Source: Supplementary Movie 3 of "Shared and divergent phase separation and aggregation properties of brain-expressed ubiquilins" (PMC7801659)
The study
The authors compare three closely related human protein quality-control proteins, UBQLN1, UBQLN2 and UBQLN4. They study their assembly with purified protein fragments, transfected human cells and human brain tissue, and film fluorescently tagged versions in living cells.

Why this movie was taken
It is one of a set of short recordings of ubiquilin puncta in live cells, made in addition to photobleaching experiments on puncta mobility. This one shows wild-type human UBQLN2 fused to eGFP, apparently in transiently transfected HEK-293T cells (the line used for the live imaging; the movie legend does not name it). Bright signal is eGFP-UBQLN2. The view is a very small single-panel greyscale crop (22 by 22 pixels, 40 frames). The legend gives a scale bar of 2.5 µm, but it may not be readable at this size. The live imaging in the paper used a Nikon A-1 confocal with a 40x water lens, about 24 h after transfection. The frame interval is not stated for this movie, and no bleaching step is mentioned for it.

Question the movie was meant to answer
How do UBQLN2 puncta behave over time in a living cell, in number, position, size, shape and brightness?

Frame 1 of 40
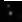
UBQLN2 is a shuttle protein of the cell's quality-control system. Its UBL domain docks on the proteasome, its UBA domain binds ubiquitin on tagged clients, and the STI1 regions between them bind chaperones and exposed hydrophobic segments, and also help UBQLN2 molecules bind each other. In other work, this multivalent self-association lets purified UBQLN2 condense into liquid-like droplets, which binding of single ubiquitin can dissolve (PMC10273310). In cells UBQLN2 gathers into puncta, and some disease-linked mutations alter them (PMC10933299). This recording asks whether wild-type eGFP-UBQLN2 puncta persist, move, fuse or disperse.

In this small patch of a cell, probably cytoplasm, UBQLN2 is already concentrated in two separate, compact puncta, one brighter and larger than its neighbour. If the solid bar along the edge is the 2.5 µm scale bar, the puncta appear only about 0.3 to 0.4 µm across at half height and sit about 1.1 µm apart. That is close to the resolution limit, so their true size may be smaller and their round outlines cannot by themselves establish a liquid state. The dimmer punctum, with a little over a third of its neighbour's total signal, may hold less UBQLN2 or lie partly out of focus. Little signal lies between them, which fits strong partitioning into puncta, although the display contrast could hide a dilute soluble pool. Overexpression may also promote assembly. One frame cannot show whether the puncta are mobile or exchanging molecules.

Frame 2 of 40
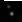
The UBQLN2 puncta are not rigidly fixed in place: both shift within one frame interval while staying separate and compact. If the bar reading holds, the brighter punctum moves about 0.2 µm and its dimmer neighbour slightly over 0.1 µm. Part of that movement is in the same direction, so cytoplasmic flow or drift of the cell or stage could carry both. The brighter one also moves sideways relative to the other, a difference of about one original pixel, which hints at independent jostling.

Small assemblies like these probably get pushed about by thermal motion and active stirring of the cytoplasm. One step cannot separate this from motor transport, and without the frame interval it gives no speed. The gap between them stays near 1 µm, with no sign of fusion. The brighter punctum's slight brightening could be a focus change, so it need not mean UBQLN2 recruitment. Movement of whole puncta also says nothing yet about molecules exchanging inside them.

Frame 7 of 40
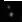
Both UBQLN2 puncta persist as separate assemblies and jostle back and forth around nearly the same place. They first shift together one way, then reverse together, so part of the motion is probably shared, from cytoplasmic stirring or cell or stage movement. Their spacing also narrows from about 1.1 to 0.9 µm by frame 6, then reopens as the brighter punctum moves away while its neighbour barely shifts. This strengthens the earlier hint of independent motion, although these changes are only about one original pixel.

Reversals with little net travel fit confined thermal and active jostling, perhaps with crowding or tethering, better than sustained motor transport. The approach does not lead to fusion, but the puncta never visibly touch, so it does not test whether they are liquid. The brighter punctum holds a similar signal, with no sign of steady growth or dissolution. Its brief elongation, and the dimmer one's tighter outline, could come from motion, focus or coarse pixel sampling rather than reshaping.

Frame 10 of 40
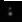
The two UBQLN2 puncta come closer than at any earlier point, and now they clearly move independently. Their spacing shrinks gradually over two frames, from about 1.1 to 0.9 µm if the bar reading holds, then drops to roughly 0.75 µm in the last step. Most of that step belongs to the dimmer punctum, which jumps about 0.3 µm, nearly two original pixels. The brighter one shifts about half as far, sideways in the opposite direction, so cell or stage drift alone cannot explain the approach.

The smaller-looking punctum probably diffuses more freely or sits in a more actively stirred spot; one jump cannot exclude brief motor-driven transport or show attraction between them. A dark gap still separates them, so they have not visibly docked or fused. The brighter punctum looks rounder and slightly less intense at its peak, but at this sampling, that cannot be told apart from focus or motion effects, let alone read as liquid relaxation or UBQLN2 loss.

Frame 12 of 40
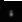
The two UBQLN2 puncta have come together and now appear to be docking, the first encounter here that could test whether they fuse. Their centres close from about 0.75 to 0.57 to 0.45 µm if the bar reading holds. The dark gap fills with a faint bridge, then becomes a continuous shoulder joining the two. The dimmer punctum does most of the approaching. In the last step both also shift in the same direction, which could be shared flow or drift, or the pair beginning to move as one.

If they are truly touching, UBQLN2's multivalent self-association, perhaps helped by shared ubiquitinated clients, could hold them together. The pair is still lopsided, with a bright body and a dimmer lobe rather than one rounded assembly, so fusion is not established. At this spacing, close to the resolution limit, blur alone could produce the bridge, and the puncta might lie at different depths. Rounding and lasting cohesion would favour liquid-like fusion; renewed separation would favour a passing encounter.

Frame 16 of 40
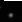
The two UBQLN2 puncta now behave as one assembly, most simply because they have fused. The lopsided pair becomes a single elongated body within one frame, about 1.3 times longer than wide, is already compact in the next, stays slightly uneven for another, and is nearly round by frame 16. No second punctum reappears nearby. The merged body is broader than the brighter partner was, with a similar peak, and its total signal is roughly 1.2 to 1.3 times that partner's and within about 15% of the pair's combined signal. UBQLN2 from both has therefore been pooled; the dimmer punctum has not simply dispersed or left focus.

Coalescence followed by rounding is what surface tension would do to a liquid-like condensate: UBQLN2's weak, multivalent contacts break and re-form, letting molecules rearrange and reduce exposed surface. This favours fusion over a passing encounter. However, two solid particles stacked along the optical axis or clustered below the resolution limit would also pool their signal and could look similar, so internal mixing is not shown. Without the frame interval, the relaxation cannot yield a viscosity. Lasting cohesion is the next test.

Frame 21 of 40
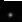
The merged UBQLN2 assembly holds together: for all five further frames it remains one compact body, with no second punctum budding off or reappearing beside it. This weakens the idea of a passing encounter. It fits UBQLN2 from both puncta staying in one condensate, held by many weak contacts, though firmly stuck solid particles would also cohere.

The assembly still jostles and reverses, with steps of up to about 0.12 µm (just under one original pixel), yet it ends within 0.1 µm of where it was in frame 16. Such trapped motion is expected for thermal and active stirring inside a crowded or tethered pocket of cytoplasm. Its outline briefly looks squarer, then longer, but these changes are too close to the sampling limit to count as droplet deformation. Its peak becomes modestly brighter and more concentrated while its total signal changes by only about 5% overall. That fits compaction, focus or pixel alignment better than large recruitment of new UBQLN2.

A faint signal at the crop edge strengthens in frames 17 and 18, then fades; it may be another punctum passing by, but it cannot be identified.

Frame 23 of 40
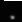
The merged UBQLN2 assembly breaks out of its local jostling and travels as a single unit. After a step of roughly 0.13 µm it jumps about 0.35 µm if the bar reading holds, around two and a half original pixels and its largest step since merging. Its peak signal stays similar and no second punctum is left behind, so whatever holds the UBQLN2 together survives the move. That supports lasting cohesion, but a liquid condensate and firmly stuck particles would both pass this test.

A tether or crowded pocket may have given way, or active cytoplasmic stirring may have pushed the assembly. Such a jump by the larger, merged body weakens my suggestion that small size explained the dimmer punctum's earlier leap. The second step turns by nearly 50° from the first, so the two do not make a straight run, although a brief motor pull remains possible. With no neighbouring punctum left as a reference, cell or stage drift does too. The flatter, squarer outline is within pixel-sampling error.

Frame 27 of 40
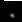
The merged UBQLN2 assembly settles after its leap, then moves back, undoing about two thirds of the leap along its axis by frame 27, and becomes lopsided. It barely shifts through frame 25, tapers slightly in frame 26, then steps roughly 0.2 µm back in frame 27, if the bar reading holds. A pause followed by a return argues against a sustained motor-driven run; it fits back-and-forth stirring, an elastic surrounding that recoils, or drift of the cell or stage that reverses.

The new shape has a bright body and a dimmer shoulder on the side it came from, with no gap between them, so UBQLN2 remains in one connected assembly with unchanged total signal. A soft condensate pulled through crowded cytoplasm could stretch this way, two stuck particles could have rotated so that both show, and movement during the scan could smear a trailing shoulder. The shape alone cannot choose between them: the body is only about 1.2 times longer than wide, no more than the brighter punctum sometimes looked while still single, so it could also be sampling. Quick rerounding would fit a liquid; a persistent second lobe or separation would favour a cluster.

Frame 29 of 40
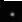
The UBQLN2 assembly quickly returns to one compact, rounded body, so no stable second lobe has emerged. The shoulder is gone in the next frame, leaving a broader, slightly dimmer body with a faint taper on the opposite side. By frame 29 the body is nearly round and its peak signal has recovered. Its centre hardly moves at first, then steps about 0.19 µm if the bar reading holds, again back along the path of the earlier leap. That leap is now fully undone along its own axis, so it did not begin a sustained transport run; reversing cytoplasmic stirring, elastic recoil of the surroundings, or cell or stage drift are likelier.

Rerounding is the result I said would favour a liquid, with surface tension pulling a briefly stretched condensate back into shape as UBQLN2 contacts rearrange. The support is weak, though, because the shoulder lasted a single frame and spanned only a pixel or two, so it may never have been a real deformation. Two stuck particles turning back into line along the optical axis would also look round. Cohesion is now well supported; internal mixing remains untested.

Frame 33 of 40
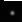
The merged UBQLN2 assembly keeps its identity and goes on wandering, with no sign of splitting or dissolving. If the bar reading holds, it drifts about 0.15 µm one way through frame 31, then reverses that sideways movement and shifts along a second direction. It ends about 0.2 µm from its starting place. Since frame 22 its displacement has grown steadily with elapsed frames, unlike the trapped jostling before the leap. The assembly now behaves more like a freely wandering particle stirred by heat and active cytoplasm than one held in a pocket. A turn like this argues against a steady motor-driven run, though shared cell or stage drift cannot be excluded.

The slightly skewed outline in frames 30 and 31 gives way to a round one in frames 32 and 33. That fits a cohesive, possibly liquid condensate, but the change is at the sampling limit. The final body is a little dimmer at its peak and slightly more spread, while its total signal is nearly unchanged. This points to focus or pixel alignment rather than UBQLN2 leaving. Stability of the whole assembly still does not show whether molecules exchange inside it.

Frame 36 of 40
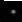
The merged UBQLN2 assembly stays whole while it drifts, taking three small steps of about 0.10 to 0.16 µm if the bar reading holds, with a net shift of roughly 0.23 µm. The first step goes mainly one way, the second turns nearly sideways, and the third combines the two directions. This wandering path fits thermal and active stirring of the cytoplasm better than a steady motor run, although slow flow or cell or stage drift could add to it.

The assembly looks tightest and brightest in frame 34, tapers slightly on its rear side in frame 35, and becomes squarer in frame 36. A soft condensate could deform like this, but each change is near one original pixel, and motion during the scan or focus could produce it. No second punctum separates, and the signal ends close to where it began, so UBQLN2 shows no clear net gain or loss. Cohesion is reinforced; internal exchange remains untested.

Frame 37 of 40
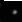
The merged UBQLN2 assembly makes another larger hop as a single body, about 0.21 µm in one frame if the bar reading holds, though short of the 0.35 µm leap at frame 23. The hop continues the sideways movement of the two frames before it, adding up to about 0.4 µm in one direction over three frames. A short motor pull, local cytoplasmic flow, or cell or stage drift could give such a run, but so can chance in a particle being stirred at random, and without a second punctum for reference they cannot be told apart. The uneven step sizes suit crowded, actively stirred cytoplasm that sometimes holds a particle back and sometimes lets it go.

The squarer outline of frame 36 becomes a slightly slanted oval, with its peak nearer the leading side. A soft condensate might lag this way, but scan motion and pixel alignment are simpler explanations for so small a skew. The peak signal is nearly unchanged and no fragment is left behind, so UBQLN2 stays together through the hop, as firmly stuck solid particles also would.

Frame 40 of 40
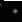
The merged UBQLN2 assembly ends the recording as one compact body, still being jostled. After frame 37's hop it slows to steps of roughly 0.06 and 0.09 µm if the bar reading holds, still mainly in the same direction, then turns back and sideways by about 0.14 µm. From frame 34 to 39 it thus travels about 0.53 µm on a nearly straight course before turning. That could be a short transport run, slow flow, or cell or stage drift, but a random walk with steps like these makes a run this long about as often as not, so motor transport is not shown.

The slanted oval becomes round by frame 39, then tapers slightly in frame 40 with nearly the same peak signal. A soft condensate could flex this way, but so small a change is within sampling error.

Across the movie, two puncta became one and did not visibly separate again, with their combined signal kept. Liquid-like coalescence through weak UBQLN2 contacts is the likeliest explanation, but firmly stuck particles remain possible. In other work, appearance alone could not tell liquid-like UBQLN2 condensates from stable aggregates (PMC10933299). Photobleaching part of the assembly would test internal mixing, and recovery of a fully bleached one would test exchange with the cytoplasm.

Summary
UBQLN2 is a quality-control shuttle that links ubiquitinated clients to the proteasome. In other work its STI1-II region drives the self-association needed for condensation into droplets (PMC10273310). No frame interval is given, so times are frame numbers, and distances assume the bar is 2.5 µm. The authors' legend calls the event fusion.

At frame 1, eGFP-UBQLN2 sits in two compact puncta about 1.1 µm apart. Both jostle, and they move independently by frame 10, when their spacing is about 0.75 µm. They meet by frames 11–12 and become one nearly round body by frame 16. That body carries close to the pair's combined signal and does not visibly split again. It leaps about 0.35 µm at frame 23, looks slightly lopsided in frame 27 and is nearly round again by frame 29, by which time the leap has been undone along its own axis.

Motion has two regimes: trapped jostling through frame 22, then freer wandering that ends nearly 1 µm from its frame 23 position. A pocket or tether may have given way, though cell or stage drift could contribute. Weak, rearranging UBQLN2 contacts probably explain the merger; stuck particles remain possible.

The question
The movie answers the question partly. Number: two puncta become one (frames 10–16), which stays single to frame 40, apart from signals at the crop edge. Position: puncta move in uneven steps with occasional larger ones, the dimmer punctum in frames 10 and 12 and the merged body in frames 23, 27, 29 and 37. A nearly straight 0.5 µm stretch in frames 34–39 is no longer than chance wandering would give, so directed transport is not shown. Size and shape: the merged body is broader than either partner; it rounds by frame 16, and later shape changes are no larger than those of the brighter punctum before the merger. Brightness: the merged body's total is about 1.4 times the brighter partner's from frame 18 on and within about 10% of the pair's sum, with no progressive loss; its peak is modestly higher. One pair in one cell cannot show typical behaviour, rates, or molecular exchange.

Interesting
1. UBQLN2 from both puncta is kept on merging: the pair's summed signal dips by roughly 10–15% just after contact, then returns to about its earlier value. This rules against the dimmer punctum simply leaving, but two stacked particles would add up too. Confidence is moderate for pooling, low for mixing. Test: label two UBQLN2 pools differently and watch them mix, and bleach half of a freshly merged body. In other work wild-type granules in HEK293 cells recover after bleaching, yet appearance alone does not separate condensates from aggregates (PMC10933299).

2. The merged body leaps as far as the smaller punctum did, and escapes its trapped state only after merging, so size alone does not set its motion. Active cytoplasmic stirring, a released tether or brief motor pulls could be responsible. Confidence is low, because drift is uncorrected. Test: track many puncta against fiducial markers, with timed frames, before and after depolymerising microtubules or actin, or depleting ATP.

3. A faint signal comes and goes at the crop edge, around frames 15–18, 28–31 and 37–40. Neighbouring puncta may approach repeatedly, so coarsening could continue; fission could oppose it, since a UBQLN4 body in the same set of movies stretches and splits. Confidence is low. Test: film whole cells, counting encounters, fusions and splits across expression levels, including endogenously tagged UBQLN2.

